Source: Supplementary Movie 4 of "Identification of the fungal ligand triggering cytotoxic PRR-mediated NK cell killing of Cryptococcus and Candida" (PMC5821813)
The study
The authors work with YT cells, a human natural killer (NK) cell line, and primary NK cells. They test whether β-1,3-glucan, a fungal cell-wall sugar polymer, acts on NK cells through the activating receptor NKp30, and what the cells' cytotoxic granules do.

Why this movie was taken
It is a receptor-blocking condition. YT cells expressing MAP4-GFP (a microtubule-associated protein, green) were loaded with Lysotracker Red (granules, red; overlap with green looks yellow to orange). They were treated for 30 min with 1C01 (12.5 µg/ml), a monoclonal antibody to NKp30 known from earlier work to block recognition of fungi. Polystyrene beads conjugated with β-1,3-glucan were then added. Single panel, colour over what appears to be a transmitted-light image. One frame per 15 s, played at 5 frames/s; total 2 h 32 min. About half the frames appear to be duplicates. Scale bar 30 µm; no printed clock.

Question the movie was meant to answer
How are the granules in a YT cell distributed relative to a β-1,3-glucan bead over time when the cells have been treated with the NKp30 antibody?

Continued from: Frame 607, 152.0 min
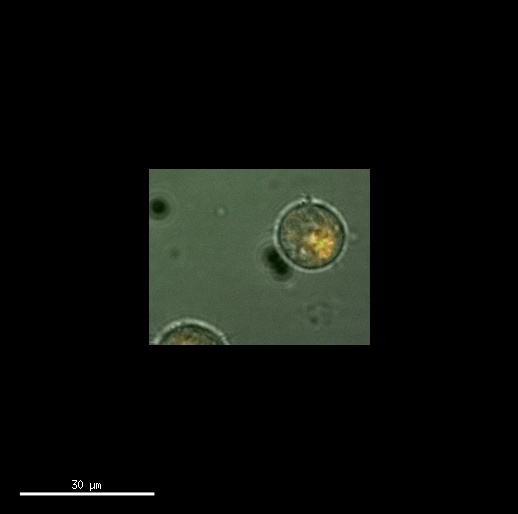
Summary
YT cells carry acidic cytotoxic granules that microtubules can gather at the centrosome. In NK cells generally, activating-receptor signalling then turns the centrosome and granules toward the target. Here, with NKp30 antibody present, one YT cell stayed near a pair of β-1,3-glucan beads for most of 152 min, repeatedly separating and returning. At 0–5 min its Lysotracker granules were scattered, mostly away from the beads. From about 10 to 38 min its MAP4-GFP focus, probably the centrosome, swung past the bead direction with the main granule cluster. Diffuse granule signal favoured the bead side at about 40–50 min, then evened out. From about 44 min granules began to gather around the focus, more tightly after 66 and again after 96 min, while the focus lay beyond the cell centre. Both moved partly bead-side at 124–130 min, but this was lost by 138 min. At 152 min they lay nearly side-on to the beads. Other cells contacted the beads only briefly, near 4, 73, 85 and 105–108 min, without clear polarization.

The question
Granules began scattered in the main YT cell and later clustered around its probable centrosome, but did not stably gather at the β-1,3-glucan beads. The frames at 0, 5, 72.7, 105.3 and 152 min show this; the bead-side excesses at 40–50 and 124–130 min and the patch at 54–57 min were temporary. The descriptive answer is fairly clear for this cell, though rotation, focus changes and loose contact limit it. The movie alone cannot show that the antibody caused this, but companion recordings help. Granules became bead-sided and stayed so after about 25–35 min in an isotype-treated cell and 40–55 min in an untreated one, but not with unconjugated beads or, by eye, after NKp30 knockdown. Both polarizing cells also drew off their bead at times, so a brief gap alone does not prevent polarization. Together these favour a requirement for NKp30, with about one cell per condition. Poor contact may itself follow from blockade, since blocking or knocking down NKp30 reduces fungal binding (PMC5225108).

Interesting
First, granules converged on the probable centrosome without lasting bead-directed polarization (44–152 min), and stayed converged while the cell was off the beads (134–145 min). Another cell had clustered granules before touching a bead (76–84 min). Convergence therefore probably does not need the glucan signal here. In other work it occurs even at inhibitory contacts, and high-dose IL-2 can induce it without adhesion (PMC9088006). I am fairly sure of the clustering, less so of its cause. Tracking granules and a centrosome marker in three dimensions, with no beads and with and without Src-kinase inhibition, would test this.

Second, the cell's contents turned while the beads kept their place at its edge (10–38 and 122–130 min), twice by 70–80° within about 2 min. The interior may turn beneath a stationary surface, or the cell may roll without gripping the beads. I am fairly sure of the joint turning, not the mechanism. Surface-bound particles and a nuclear marker would separate these options.

Third, the larger cell's projections led as it entered and fanned out beside the beads (102–105.3 min), yet it left by 109.4 min. They might be exploratory filopodia that engage weakly without NKp30; this is a guess. Actin imaging and bead-pull measurements, with and without 1C01, would test it.

